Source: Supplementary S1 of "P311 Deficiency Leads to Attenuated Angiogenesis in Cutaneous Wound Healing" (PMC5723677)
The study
The authors compare wild-type (WT) and P311 knockout (KO) mice, and dermal microvascular endothelial cells cultured from their skin, to ask whether P311 has a role in angiogenesis during skin wound healing.

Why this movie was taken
It is the time-lapse of the scratch wound assay. Endothelial cells isolated from the skin of 3-day-old mice with CD31 magnetic beads were grown to confluence in 24-well plates, scratched with a pipette tip (0 h) and filmed for 24 h on a Zeiss video microscope. Top panel: P311 KO; bottom panel: P311 WT, as labelled. The images are greyscale transmitted light with no fluorescent marker. The printed clock runs from 00:00 to 24:00 (hours); 49 frames imply about 30 min per frame, though the interval is not stated. The scale bar reads "100 unit"; the related still figure gives 100 µm, but the movie's unit is not confirmed. The file has no descriptive caption.

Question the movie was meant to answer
How do cells of each genotype behave at the scratch edges and in the cell-free area over 24 h, and do the two genotypes differ?

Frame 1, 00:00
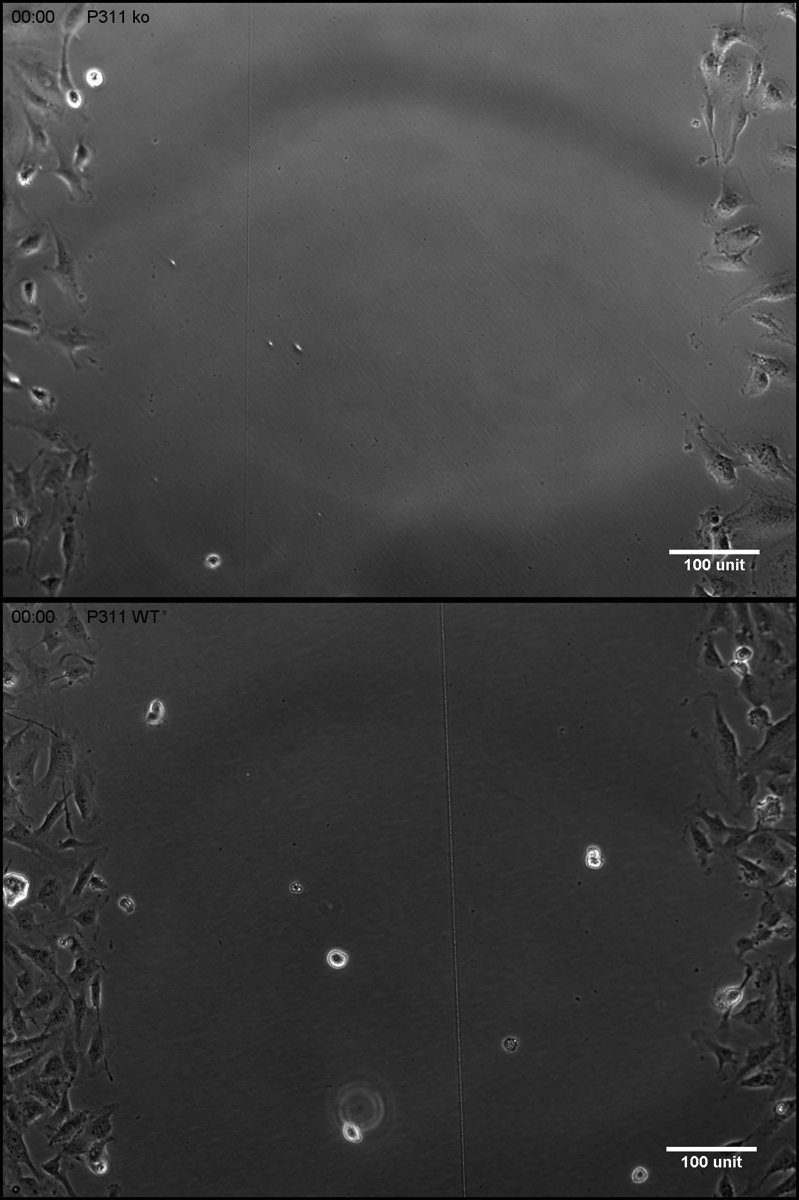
Dermal microvascular endothelial cells normally sit in a sheet, held to each other by VE-cadherin junctions and to their matrix by integrins. A scratch removes neighbours and opens free substrate. In other endothelial cultures, the cells at the margin then polarise toward the space: Rac-driven actin pushes out lamellipodia, new adhesions give traction, and myosin pulls the rear along, while followers move up and division adds cells. The assay isolates this migratory part of angiogenesis, without flow, pericytes or inflammation. P311 is a small intracellular protein linked in other work to TGF-β production, the Rac1 pathway and cell motility (PMC6194156), so the comparison asks whether its loss changes how endothelial cells invade the gap.

At 0 h neither genotype has begun to close the wound. Spread, spindle-shaped or polygonal cells line both margins, and the space between, roughly 670 scale units wide in each, holds no spread cells. The few rounded, phase-bright cells there, more numerous in WT, are probably scratch-loosened or dying, though some could reattach. Some edge cells already carry thin processes, but one frame cannot show whether these are advancing. The KO margins look sparser and less continuous than the WT ones, so starting density could itself influence later closure, independently of P311.

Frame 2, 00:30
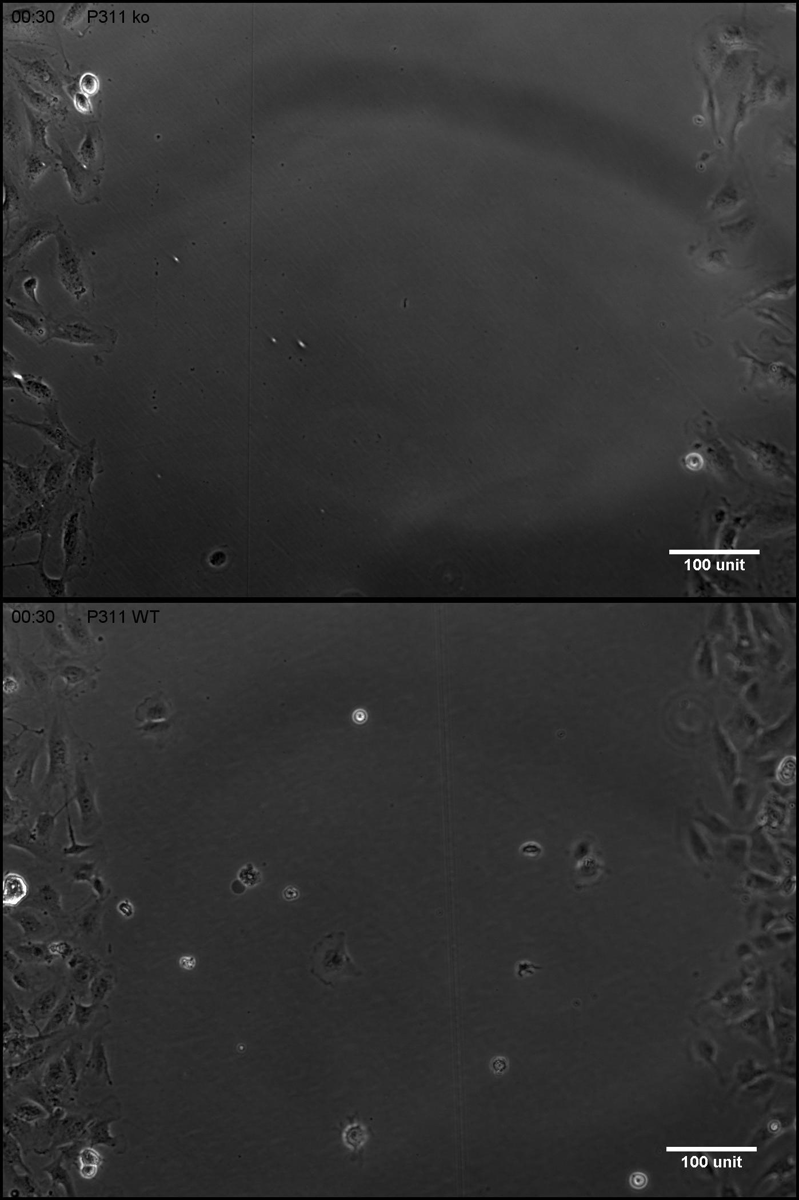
In the WT well, some loose cells in the gap are alive and re-adhering, so my earlier guess that most were dying was too pessimistic. One rounded cell near mid-gap has flattened in place into a broad, thin-edged cell within 30 min. Another near the upper left margin has lost its bright halo and spread, and a third, lower down, now has a ragged, spiky rim. Such speed fits integrins binding the exposed substrate while actin drives filopodia and lamellipodia outward. Additional rounded cells have appeared in the gap, probably settling from the medium.

The KO gap gains no spread cell; its one loose cell near the lower left has darkened, perhaps from early flattening or the focus shift. Neither sheet has clearly advanced: a few KO left-edge cells reach slightly farther, but the right margin is too blurred to judge. WT therefore gains cells inside the wound that did not migrate from its edges, which could exaggerate any genotype difference in closure.

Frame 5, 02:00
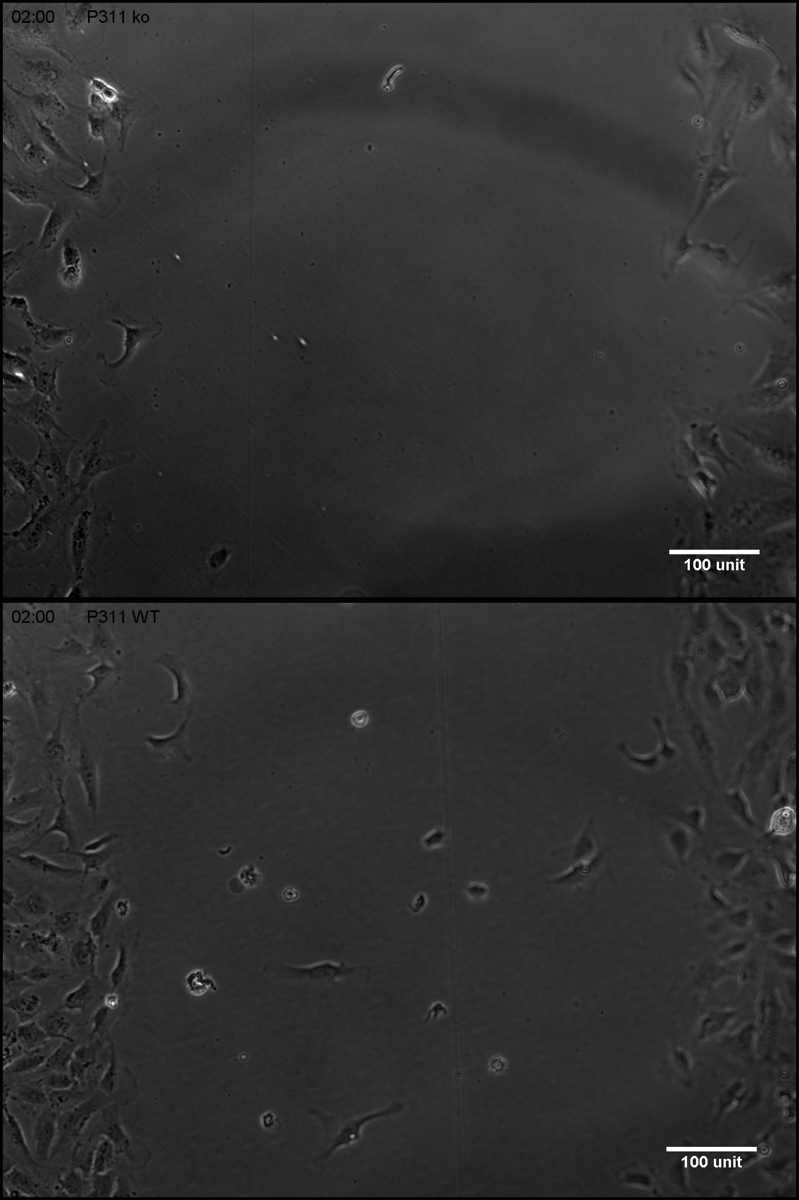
Cells of both genotypes are now moving from simple attachment to polarised shapes, though neither gap has closed much. In WT, the re-adhered mid-gap cell goes from a broad disc to a triangle to a narrow spindle, and the lower spiky cell also becomes elongated. Probably Rac-driven protrusion becomes confined to the ends while RhoA and myosin contract the sides. The upper-left cell I counted as one separates into two crescent-shaped cells, and a bright doublet landing near the right margin spreads within 30 min. Such pairs could be mitotic cells loosened by the scratch. Several other loose cells stay compact, so only some are viable.

KO cells are also active: one left-edge cell rounds up and becomes a doublet, probably by division, another moves ahead of its neighbours, and right-edge cells extend into the gap. P311 loss therefore does not abolish protrusion or early migration. The WT gap still has more seeded cells, which complicates comparison.

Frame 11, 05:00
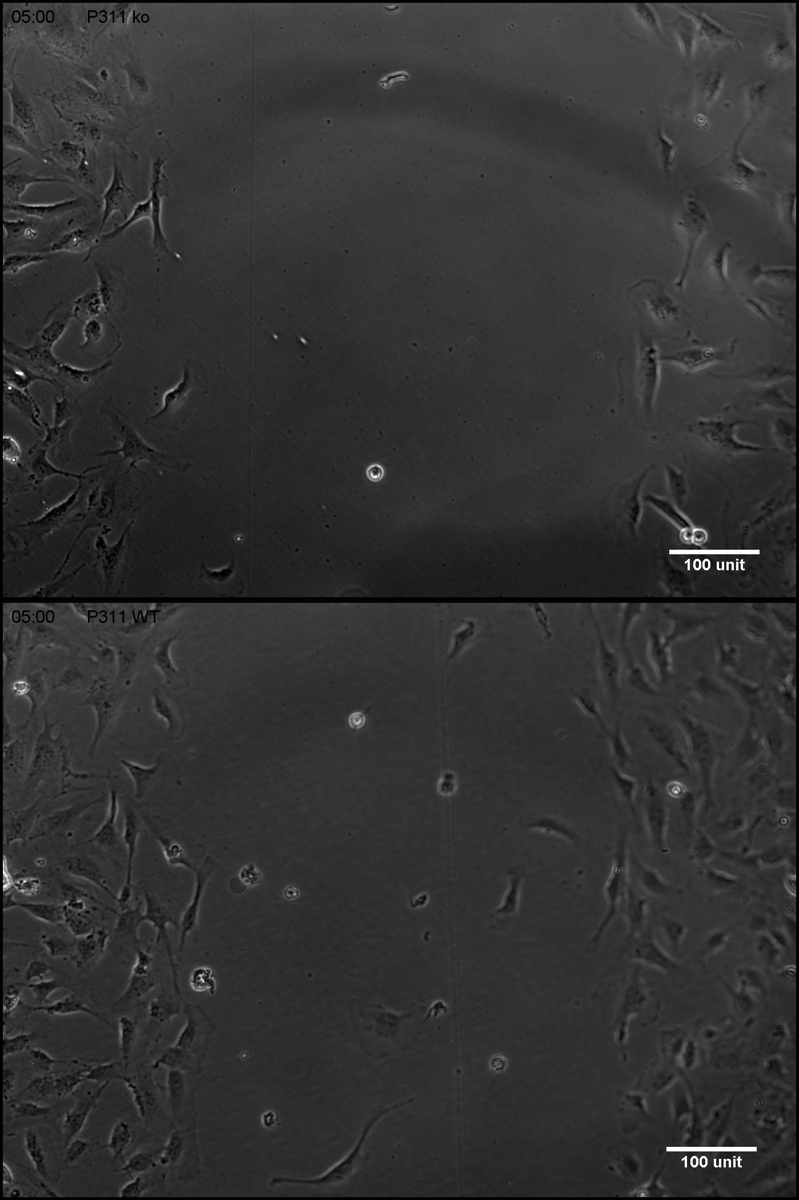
Both endothelial fronts are now migrating, mostly as loosely connected individuals rather than an unbroken sheet, and WT has taken an early lead. The average distance between fronts has fallen from roughly 670 units to about 440 in WT and about 540 in KO. The foremost KO left-edge cell extends a tail, retracts it and travels on with a broad front, so the protrusion-adhesion-contraction cycle, probably driven by Rac and myosin, works without P311.

The WT front is denser, and it also absorbs seeded cells: the upper-left pair and several cells near the right margin now lie beside it, so part of its lead is incorporation rather than faster crawling. Polarity remains unstable in isolation, since the mid-gap WT spindle turns about 90° over two hours, then flattens again.

Two WT loose cells that had stayed compact elongate and move, though one rounds up again. The KO lower-left loose cell also spreads, while a newly settled one stays round. The KO left-edge doublet respreads and a rounded right-edge cell becomes two, supporting continued division.

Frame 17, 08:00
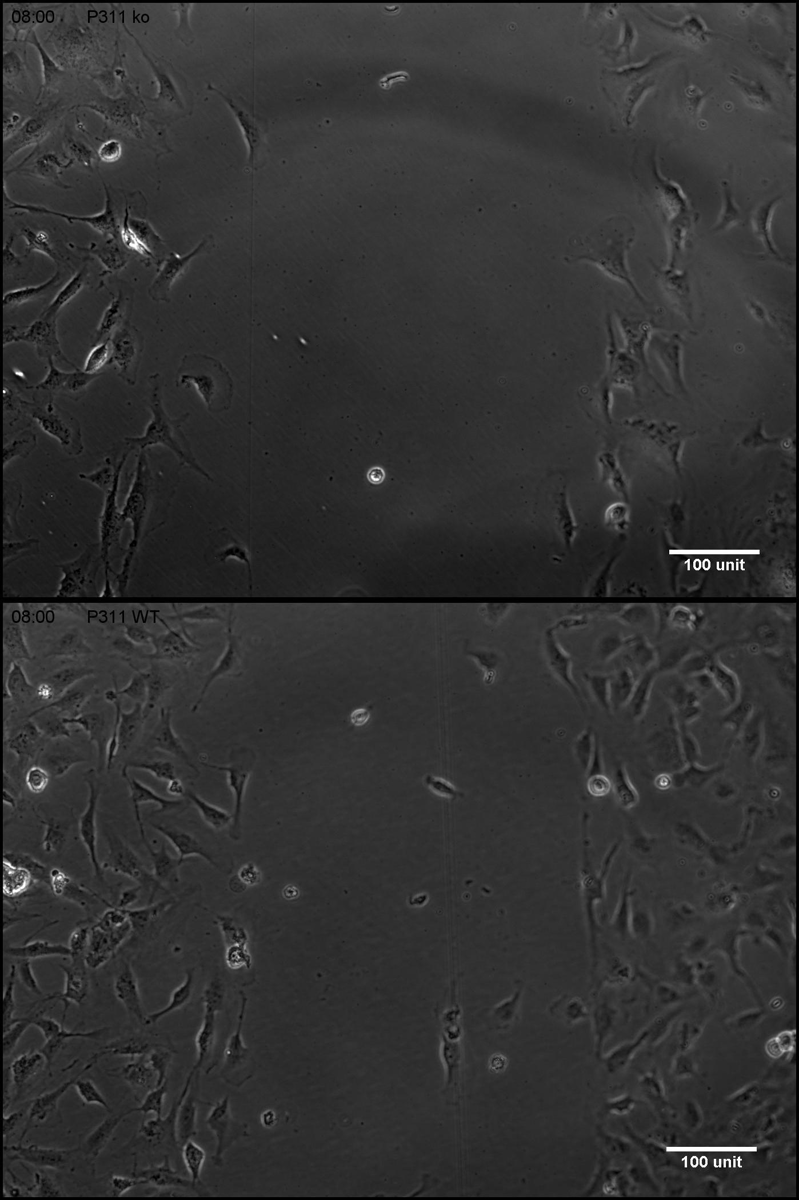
Migration and division are now working together: leading cells narrow both gaps while mitoses add cells behind them. In WT, cells well behind the right margin round up, appear as daughter pairs by 06:30 and are flat again about half an hour later; other pairs form at the lower left and upper right. Rounding probably reflects adhesion disassembly and cortical actomyosin tension. In KO, the right-edge pair respreads by 06:00, strengthening the division reading, and two more cells are round at 08:00. WT shows more divisions, but it also has more cells.

KO cells extend broad lamellae from both margins, although some left-edge cells contract into a bright cluster, so advance is uneven. They nevertheless keep pace over these three hours: open space shrinks by nearly 30 units per hour in both wells. The WT gap stays 80 to 100 units narrower because of its earlier lead.

In the WT gap, the flattened cell meets a compact neighbour and the two line up along a faint substrate line, perhaps by contact guidance. Another cell travels over 100 units parallel to the wound, and the lower spindle leaves view, so isolated motility does not always aid closure.

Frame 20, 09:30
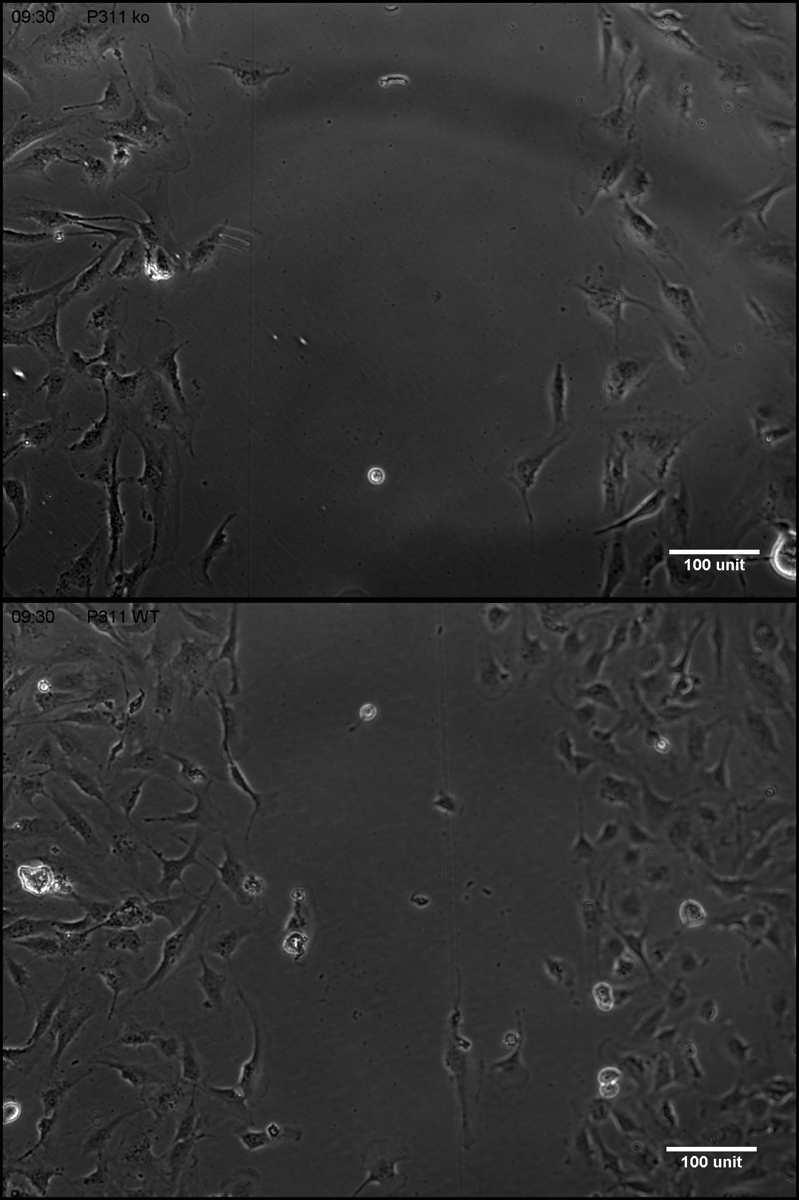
Mitosis is adding cells to both margins, and the WT right margin now gives the clearest evidence. At 09:00 two rounded cells there show a dark internal bar, probably chromosomes at metaphase. By 09:30 doublets sit at that edge, and the round cell seen at 08:00 has already respread. KO cells divide too: a left-edge cell becomes a doublet by 08:30 and is flat by 09:00, so P311 loss does not block division or respreading.

Migration remains uneven. Two KO right-edge cells move ahead of their neighbours, but the broad left-edge cell loses its lamella and backs away from the gap, so early advance is reversible. In WT, a left-edge cell with bright material attached, perhaps debris, travels about 60 units inward. The aligned WT cells lengthen along the substrate line, strengthening the contact-guidance reading, while another mid-gap cell rounds and partly respreads. Both wells still lose open space at a similar rate, so the WT gap, about 310 units against more than 400 in KO, keeps its lead without clearly enlarging it.

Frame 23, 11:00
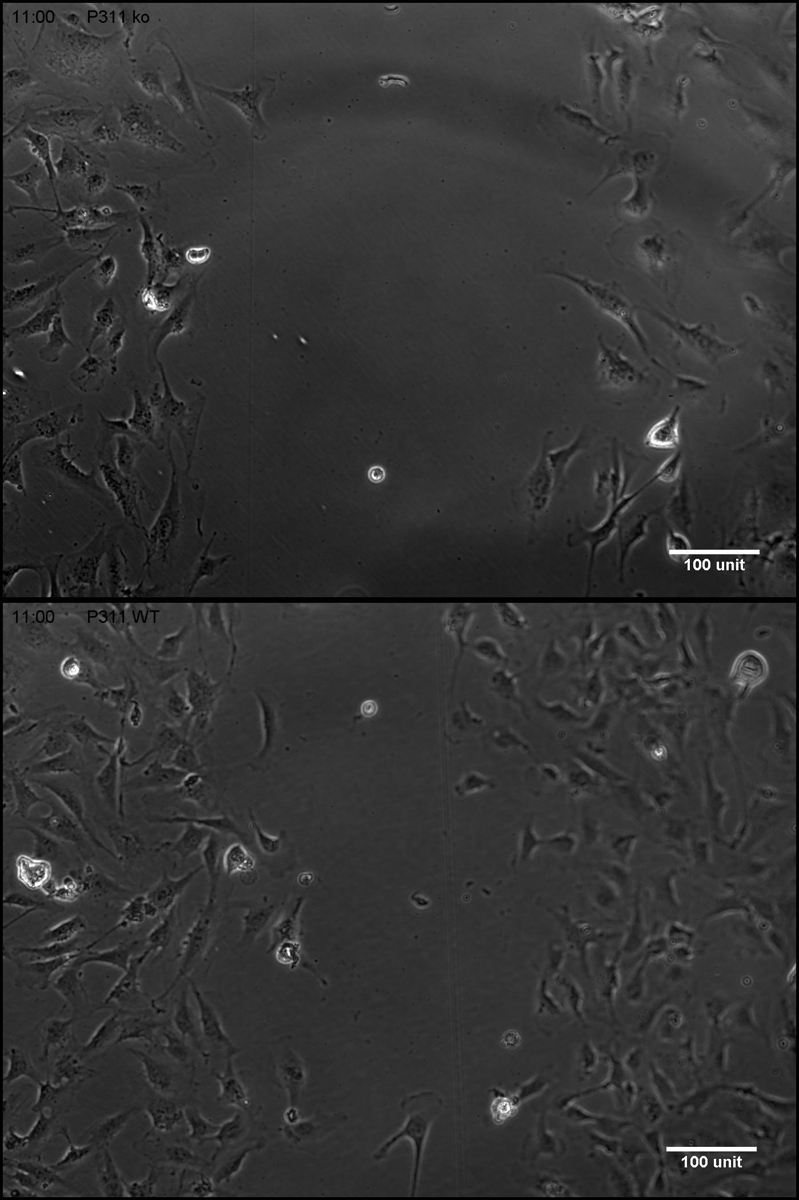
The WT front is now advancing faster than the KO front, after several hours at a similar pace. WT open space narrows by nearly 50 units on average over this interval, against about 10 in KO. WT cells along the upper right margin move inward by roughly 40 scale units, and the compact mid-gap cell crawls toward them until it lies at their edge; a long left-edge cell also moves inward. The denser WT start still confounds this.

KO cells stay active but gain little ground. Two right-edge leaders make contact and change shape without net advance, possibly slowed by contact, although a cell above them extends a long process into the gap.

Division continues in both. WT doublets respread by 10:00, and another WT cell shows a metaphase-like bar at 11:00. A KO cell beside the bright left-edge cluster is round by 10:00 and slightly elongated at 11:00, probably in mitosis, so that part of the front pauses. A broad KO right-edge cell has just contracted too.

The WT cells aligned on the substrate line left it by 10:30, so any contact guidance was transient.

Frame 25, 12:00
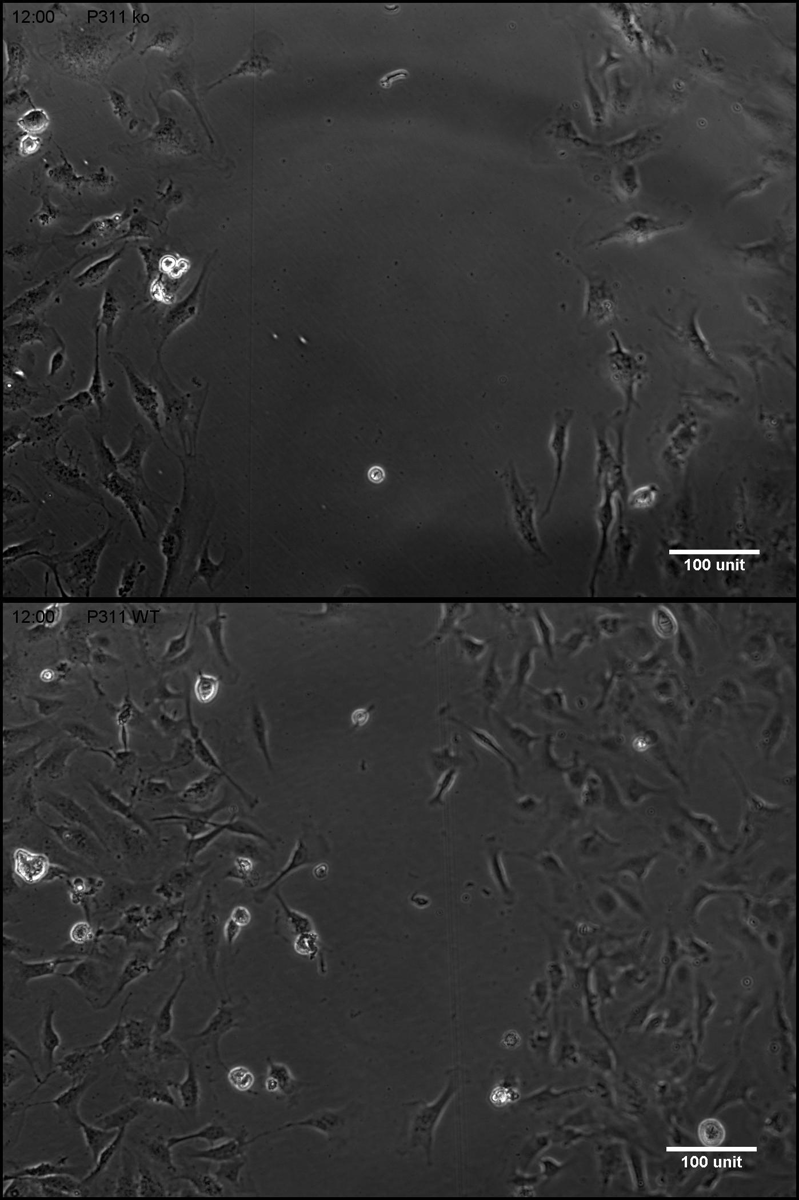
The difference in advance is widening: WT leaders keep gaining ground, while KO cells reshape and turn along their margin. In WT, two upper right-edge cells elongate and crawl about 30 units inward, and on the left a crescent-shaped cell spreads into a broad leader. The closest WT fronts are now under 200 units apart, against about 300 in KO, though WT's denser start remains a confounder.

The KO process I described earlier retracts, so that protrusion probably lacked lasting adhesion. The two touching KO leaders separate into spindles parallel to the wound, so their motility yields little closure. P311 loss may weaken directional persistence more than protrusion, but sparse neighbours could do the same.

Division continues in KO: a cell beside the left-edge cluster becomes a doublet, and the contracted right-edge cell rounds, then a flat cell occupies its place, consistent with mitosis. In WT, a cell behind the right margin is round at 11:30 and no longer round at 12:00, also probably a mitosis, while a lower-left cell rounds up but is still single. A round WT gap cell puts out short processes, probably beginning to spread; the KO one stays inert.

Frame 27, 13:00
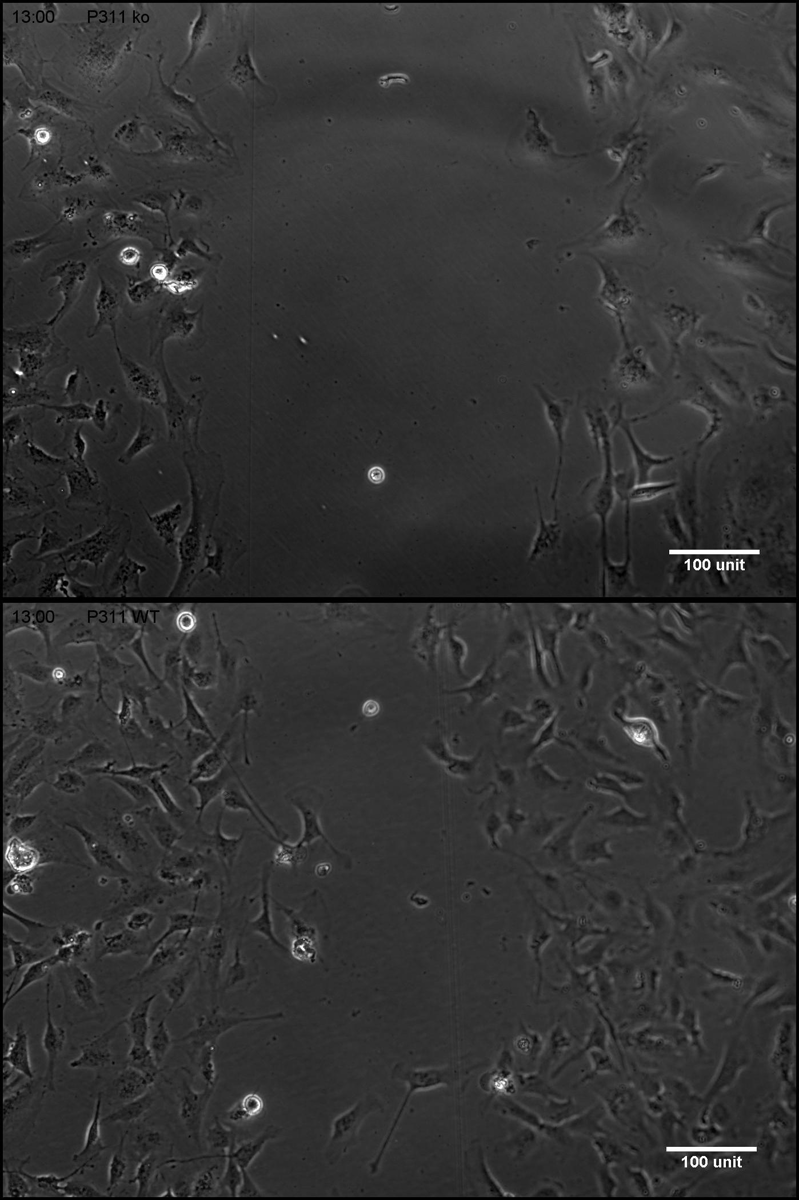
WT cells are now making their biggest gain low in the wound, where individual cells rather than a continuous sheet narrow the gap. The left-edge leader there has shortened its long tail and moved inward. The cell ahead of it swings its body toward the right margin, drawing out a thin tail, probably a rear adhesion that has not yet released. Higher up, another WT cell extends a long process to its leader, but the right front barely advances.

KO cells can also invade: an upper right-edge cell moves about 30 units inward, trailing a tail still linked to the margin. Lower down, however, a leading spindle backs away, so the KO gain is again local, fitting weak persistence or sparse support.

WT rounded cells at upper left and lower right become lobed or doublets by 12:30 and are gone by 13:00, probably completed mitoses. The round WT gap cell has withdrawn its processes, so my spreading guess was premature.

